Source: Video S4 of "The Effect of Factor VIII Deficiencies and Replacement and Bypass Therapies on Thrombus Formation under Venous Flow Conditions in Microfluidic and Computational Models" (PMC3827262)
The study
The authors perfuse recalcified human whole blood from healthy controls and from people with different levels of clotting factor VIII (hemophilia A) through microfluidic channels over a glass surface patterned with type 1 fibrillar collagen and lipidated tissue factor (2.3 fmol/cm2), and follow platelets and fibrin on that surface.

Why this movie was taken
It is the severe-deficiency example (factor VIII activity 0.4% of normal pooled plasma) in a series that also has a normal control, a mild and a moderate case. Blue is a Pacific Blue anti-CD41 antibody labelling platelets; green is Alexa Fluor 488-labelled fibrinogen added to the blood, so it reports fibrinogen or fibrin. Single panel, inverted fluorescence microscope (40X) at the upstream edge of the coated patch. Flow runs from top to bottom at a wall shear rate of 100 per second. Images were taken about every 10 s for about 5 min; the printed clock runs from 00:00:25 to 00:05:10. Scale bar 50 µm.

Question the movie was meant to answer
How do the platelet and fibrin(ogen) signals on the surface change over time, and where, in blood with this factor VIII level?

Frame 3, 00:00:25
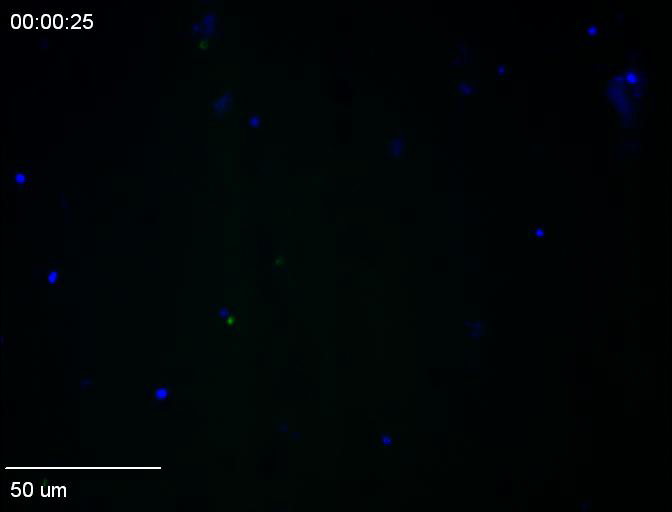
Blood is flowing over a model vein injury, where collagen captures and activates platelets while lipidated tissue factor, with factor VIIa, starts coagulation. Normally collagen holds platelets through receptors such as GPVI and α2β1, and activated αIIbβ3 (its αIIb subunit is CD41) binds fibrinogen and links platelets into aggregates. The tissue factor complex makes a little factor Xa and thrombin, and also factor IXa. On activated platelet membranes, IXa joins VIIIa as the tenase complex, whose Xa drives the thrombin burst that turns fibrinogen into fibrin. With 0.4% factor VIII, that amplification should be nearly absent. The test is whether platelets accumulate anyway, and whether tissue factor alone yields enough thrombin for fibrin against dilution by flow.

At 25 s the surface is in early adhesion. CD41 marks scattered, mostly single platelets about 3 µm across, leaving most of the coating bare. A few dimmer, more diffuse patches, the largest near the upstream edge, may be small loose clusters or platelets out of focus or in motion. Labelled fibrinogen appears only as a few specks, one touching a platelet, over a faint haze probably from plasma. The specks could be platelet-bound fibrinogen or small deposits. No fibres are visible, so there is no sign yet of fibrin formation.

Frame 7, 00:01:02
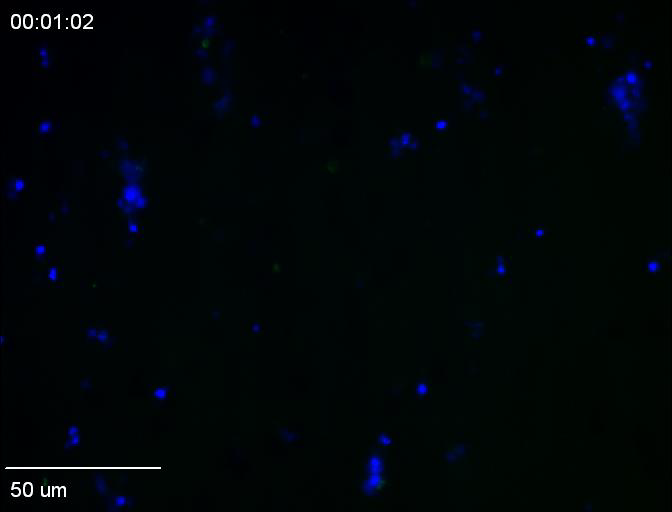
Platelets are now moving from single-cell adhesion to small aggregates, so the collagen-driven arm works with almost no factor VIII. CD41-positive cells have become more numerous, and several have gained neighbours. The dim patch near the upstream edge stayed put and now resolves into a cluster of platelets with a downstream tail, so it was adherent rather than in motion.

Two other clusters appeared within single intervals of about 10 s, one by 44 s and one near the downstream end by 62 s. That is fast enough that they may have landed partly preformed, although rapid capture is possible. The first then gained a platelet on its downstream side. Probably ADP and thromboxane from activated platelets recruit others, with αIIbβ3 bridging them. A few single platelets crept a few micrometres downstream, suggesting bonds not yet firm.

Fibrinogen signal is still only punctate. The brightest speck was gone by 34 s, but faint dots rose from three to about six and held their positions. One sits beside dim platelets at the upstream edge, and another, present by 44 s, lies where the downstream cluster then attached. They could be bound fibrinogen on cells or fragments too dim in CD41, or tiny deposits. No fibres are visible, so there is no sign of a thrombin burst.

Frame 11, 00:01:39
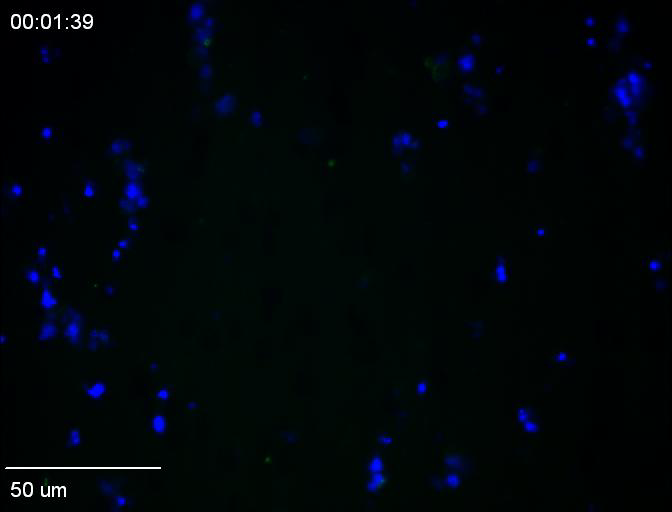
Platelet recruitment now favours places that already hold platelets, so aggregation continues despite the factor VIII deficiency. Below the large cluster on one side of the field, CD41-positive platelets settled one at a time into a short downstream string. The upstream-edge cluster also lengthened its tail. Probably ADP and thromboxane carried in the wake prime passing platelets, though fibrillar collagen running along the flow could produce the same lines.

Nearby, a new group grew in steps. A compact body and a dimmer patch had arrived by 71 s, then more platelets joined beside them by 90 to 99 s. This suggests that both abrupt capture of small aggregates and single-cell addition contribute. Much of the central surface remains bare, and one lone platelet there was lost by 71 s, perhaps because collagen is sparse there.

A rounded fibrinogen-positive body about 5 µm across, with a faint rim and little CD41, appeared beside upstream platelets by 90 s and stayed. Its arrival within one interval suggests capture, perhaps of a swollen procoagulant platelet, whose rounded form and fibrinogen-bearing coat are known from other work [PMC7062866]. One central speck was lost after 80 s and a new one appeared near the downstream edge by 90 s, but most earlier specks held their places. Without fibres, there is still no evidence of fibrin network formation.

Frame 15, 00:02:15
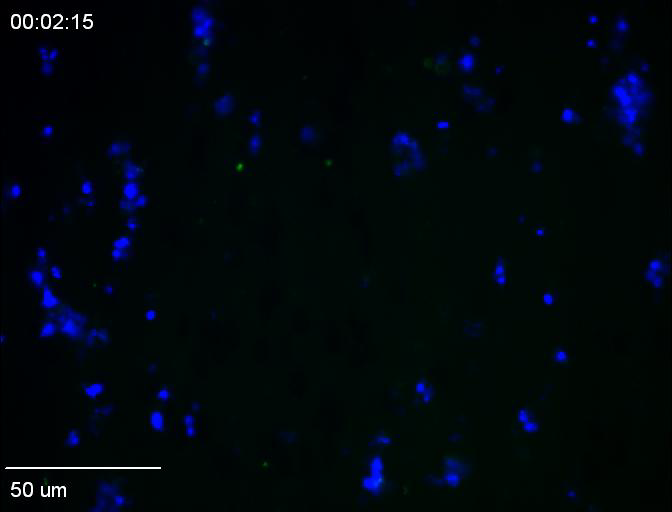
Platelet aggregates are now consolidating as well as multiplying, so collagen-driven recruitment still shows no sign of slowing despite the near absence of factor VIII. The upstream-edge cluster is filling the gap between its body and tail with CD41-positive platelets, turning a loose chain into a denser mass. In the stepwise group, platelets now bridge the separate bodies, probably through αIIbβ3 and fibrinogen, although some contraction could also contribute.

Growth remains mixed. One small cluster gained a whole downstream arc of platelets by 108 s, consistent with capture of a loose aggregate or several cells at once. Single platelets also took new sites, including one landing by 108 s and another by 126 s, and then stayed. Much of the centre is still bare.

A new fibrinogen speck appeared by 108 s, persisted and brightened in place, but it sits apart from any CD41-positive platelet. It could be a tiny surface-bound deposit or aggregated tracer. With no fibres growing from it or from the clusters, there is still no sign of a thrombin burst.

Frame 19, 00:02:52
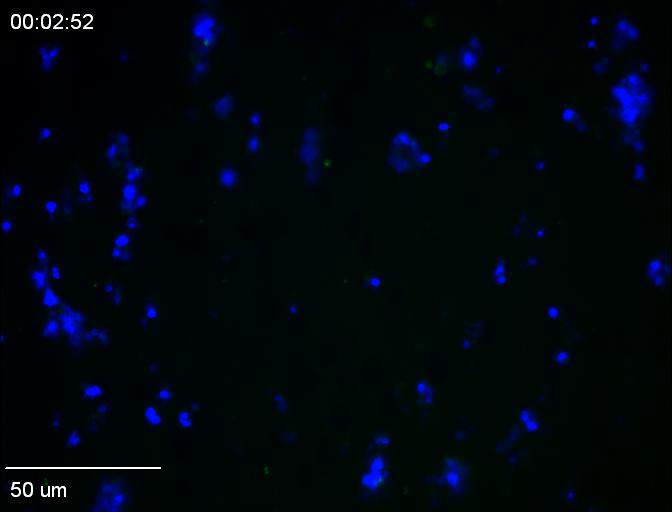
Platelet adhesion now reaches the formerly bare centre, so parts of it can capture cells. One CD41-positive platelet landed there by 144 s and another by 154 s, and both stayed. Upstream of them, a faint central platelet gained a dim downstream neighbour by 144 s, and by 172 s a brighter body had lodged in the gap between them, making one cluster elongated along the flow. Another body about 5 µm across settled on a nearby upstream site in the same step. These two abrupt gains fit capture of larger or clumped platelets, whereas the upstream-edge cluster extended its tail again.

Capture is still partly reversible. A bright body on the stepwise group at 144 s was gone 10 s later, and another beside a downstream cluster lasted one frame. These were probably platelets or small aggregates that tethered without firm αIIbβ3 bonding, although passing cells are possible. One lone platelet slid about 4 µm downstream, then held.

The brightest isolated fibrinogen speck was gone by 144 s, which argues against a firmly anchored fibrin deposit there. Fainter specks elsewhere held, and a few new ones appeared near upstream platelets, but no fibres extend from any of them. Platelet accumulation thus continues without visible fibrin, consistent with weak tenase activity, although it is still early.

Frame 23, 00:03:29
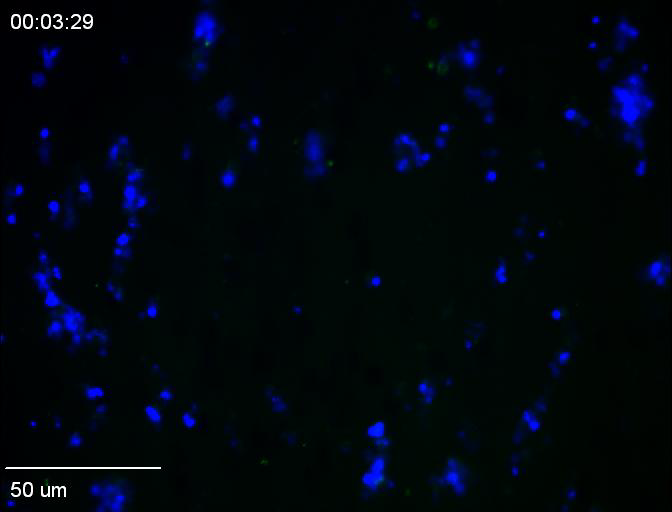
Platelet recruitment continues and is starting to join separate adhesion sites, still without a fibrin scaffold, but surface coverage grew more slowly here than in any earlier interval. Toward the downstream end, CD41-positive platelets settled by 199 s in the gap between a lone platelet and the small cluster below it, and stayed, so isolated cells are becoming a line along the flow. Wake signalling by ADP and thromboxane or an underlying collagen fibre would each explain this.

Growth is not only wake-side. A bright, multi-lobed body attached just upstream of a large downstream cluster between 199 and 209 s, so it probably arrived as a small aggregate; whether it holds is not yet known. A single platelet took a bare site by 190 s and remained, whereas another bright body near the downstream edge lasted one frame. The ring-like cluster now resolves into discrete platelets around an open gap, perhaps through rearrangement or partial loss.

Fibrinogen bodies near upstream platelets stay anchored and have become smaller and brighter rather than spreading. The oldest, beside the upstream-edge platelets, has shrunk from about 3 µm across at 25 s to about 2 µm, yet its total fluorescence is nearly unchanged. A fixed amount of bound material is therefore condensing, as a retracting platelet or fragment might do, with little new deposition there. No fibres extend from these bodies, so thrombin probably remains too low for visible fibrin growth here.

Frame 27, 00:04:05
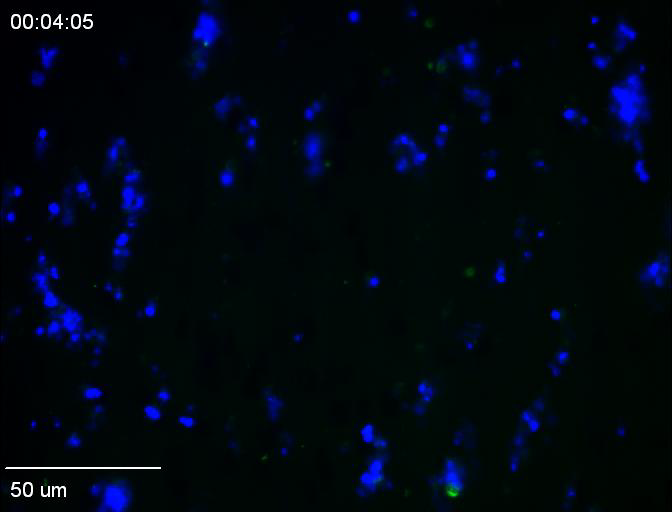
Platelet capture continues, and the strongest fibrinogen signal so far has appeared, but it looks delivered rather than grown. By 218 s a curved, partly ring-like body about 5 µm across had appeared at the downstream end of a platelet cluster near the downstream edge. It persisted, shrinking to about 3 µm with a bright crescent by 245 s, while its total fluorescence did not rise. Its appearance within one interval suggests capture from the flow, perhaps of a procoagulant platelet or of a small fibrin-bearing fragment, although rapid local deposition is possible. In other work procoagulant platelets are rounded and carry their protein coat mainly in one cap [PMC7062866], which would give such a crescent. No fibres extend from it. Another diffuse fibrinogen spot, in the centre, is first seen at 245 s.

The multi-lobed body noted earlier held, but became narrower and reoriented by 218 s, showing firm though flexible attachment. A new body landed just upstream of the elongated central cluster by 218 s, then turned and slid about 4 µm toward it by 227 s before holding, so growth is not restricted to wakes. A faint central platelet apparently slid about 9 µm downstream between 236 and 245 s, unless it detached and another landed, so some bonds remain weak after four minutes.

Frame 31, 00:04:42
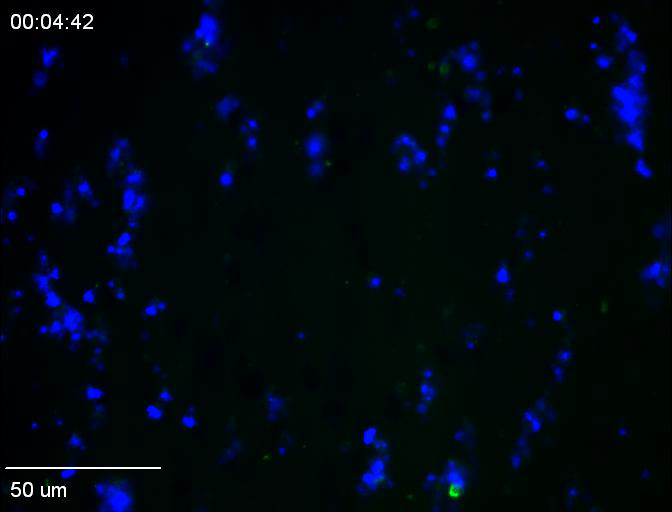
Platelets are still consolidating existing aggregates nearly five minutes in, so the collagen-driven arm shows no plateau while a fibrin network remains absent. Near the upstream edge, a CD41-positive body lodged by 263 s between the large cluster and its tail and stayed. By 273 s platelets also filled its upstream side, linking it toward a smaller neighbour. Such bridging probably uses activated αIIbβ3 with plasma fibrinogen, which needs no fibrin. Dim single platelets also settled and held below the ring-like cluster and on bare surface, but a lone platelet at the upstream edge was lost by 254 s.

The fibrinogen-positive crescent stays anchored beside its platelets and has brightened without shrinking further or growing fibres. Its total signal rose by at least half between 245 and 282 s while the oldest upstream speck stayed constant, so it is probably binding more fibrinogen or gaining a little fibrin locally. A change in its tilt or focus could contribute. The diffuse central spot remained through 273 s and was gone by 282 s, and another faint spot appeared by 254 s and persisted. The loss of the central spot suits captured material, and none of these bodies is spreading into a network, consistent with too little tenase-driven thrombin.

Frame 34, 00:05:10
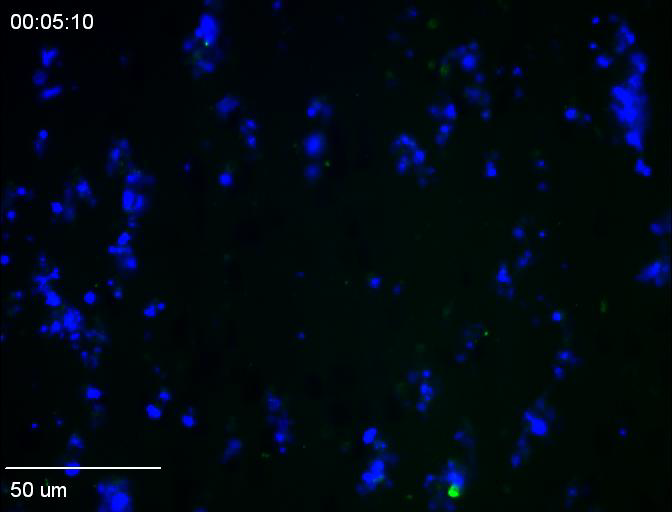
Platelet aggregates are still growing at five minutes, with no visible fibrin network, so in this blood adhesion and aggregation proceed while coagulation lags. A dim cluster in the downstream half gained a chain of CD41-positive platelets by 291 s, reaching a platelet below it, and the chain held. A lone platelet acquired an upstream partner in the same step. By 300 s platelets had joined the sides of two upstream groups, so capture is not confined to wakes. Bright bodies beside a downstream cluster and below an upstream pair appear only at 310 s, so firm adhesion is untested.

The fibrinogen-positive body filled its open centre and became a solid spot, still without fibres. Its overall size hardly changed and its signal rose again, so further local binding or deposition is possible as well as folding or contraction. A new speck beside dim platelets is also unconfirmed. Tissue factor-generated thrombin is probably too low or too diluted without tenase amplification. In the companion normal-control recording on the same kind of surface, fibres were visible by about 167 s and fibrin filled most of the field by 282 s, so the surface can support fibrin well within this time. Later fibrin, or fibrin farther downstream, cannot be excluded here.

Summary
Collagen and tissue factor start two linked responses: collagen captures platelets, while tissue factor starts thrombin production. That thrombin normally needs the factor VIIIa–IXa complex for amplification before abundant fibrin forms. Here the two responses separate.

At 25 s, CD41-positive platelets were mostly single and sparse. By 62 to 99 s they had formed small aggregates and downstream strings, through both single-cell addition and arrivals abrupt enough to suggest captured clumps. From 135 s aggregates consolidated, and after 144 s a few platelets held in the bare centre. Platelets then bridged neighbouring groups, also joining their upstream sides and flanks. Coverage grew fastest before about 135 s and slowest around 172 to 209 s, but recruitment had not stopped at 310 s. Some bonds stayed weak, with platelets sliding or leaving throughout.

Fibrinogen signal remained in specks and small rounded bodies. Many held for minutes, while a few left. Some condensed in place, and the strongest, present by 218 s on a downstream cluster, later gained signal, but none grew fibres. Probably αIIbβ3 with plasma fibrinogen holds the aggregates, while thrombin remains too low for a visible fibrin network.

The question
Platelet signal rises throughout, from scattered cells (25 s) to aggregates and strings (99 and 172 s) and larger, partly joined masses (245 and 310 s), mainly at existing adhesion sites along the flow. The centre stays sparse. Fibrin(ogen) signal stays low and focal: anchored specks, rounded bodies beside upstream platelets, and one bright body beside a downstream cluster (245 and 310 s). Above-background signal covers about 0.1% of the field at 310 s, and no fibres are visible.

The companion recordings suggest that this is a coagulation defect rather than a failure of platelet capture. In the normal control, fibrin signal began around platelets by about 86 s, fibres were visible by 167 s, and nearly the whole field was covered by 282 s. With 11.1% factor VIII, fibrin was confined mainly to aggregates and their surroundings, with fibres by the end. With 3.1% it was fainter, in patches and haloes at aggregates. Platelet coverage at similar times was only modestly lower here than in the control. This order fits weak thrombin amplification at 0.4% factor VIII. It rests on one recording per level, and display settings may differ. Fibrin below tracer sensitivity, after five minutes or farther downstream remains possible.

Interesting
1. At least three fibrinogen-positive bodies began as rounded, partly ring-like forms and became compact. The oldest shrank from about 3 µm to under 2 µm across with nearly constant total fluorescence, so it condensed rather than grew. The brightest shrank from about 5 to 3 µm by 245 s, then roughly doubled its signal by 310 s without fibres. Procoagulant platelets are rounded, with a protein-rich cap [PMC7062866], and would fit, as would captured fibrin or, for the brightest body, some local deposition. The condensation is clear; identity is uncertain. Annexin V, a fibrin-specific antibody and a thrombin inhibitor would separate these.

2. Multi-platelet bodies seemed to arrive within single 10 s intervals, although this is the upstream edge of the patch. If preformed, they probably arose in the recalcified blood or inlet, so some growth would not reflect local activation. Confidence is moderate, since rapid sequential capture could look similar. High-speed imaging and aggregate counts in inlet blood would test it.

3. Platelet strings ran along the flow while the centre stayed sparse. Wake signalling by ADP and thromboxane, or collagen layout, could explain this. The pattern is clear, but its cause is open. Imaging the collagen beforehand, then blocking P2Y12 and cyclooxygenase, would distinguish them.

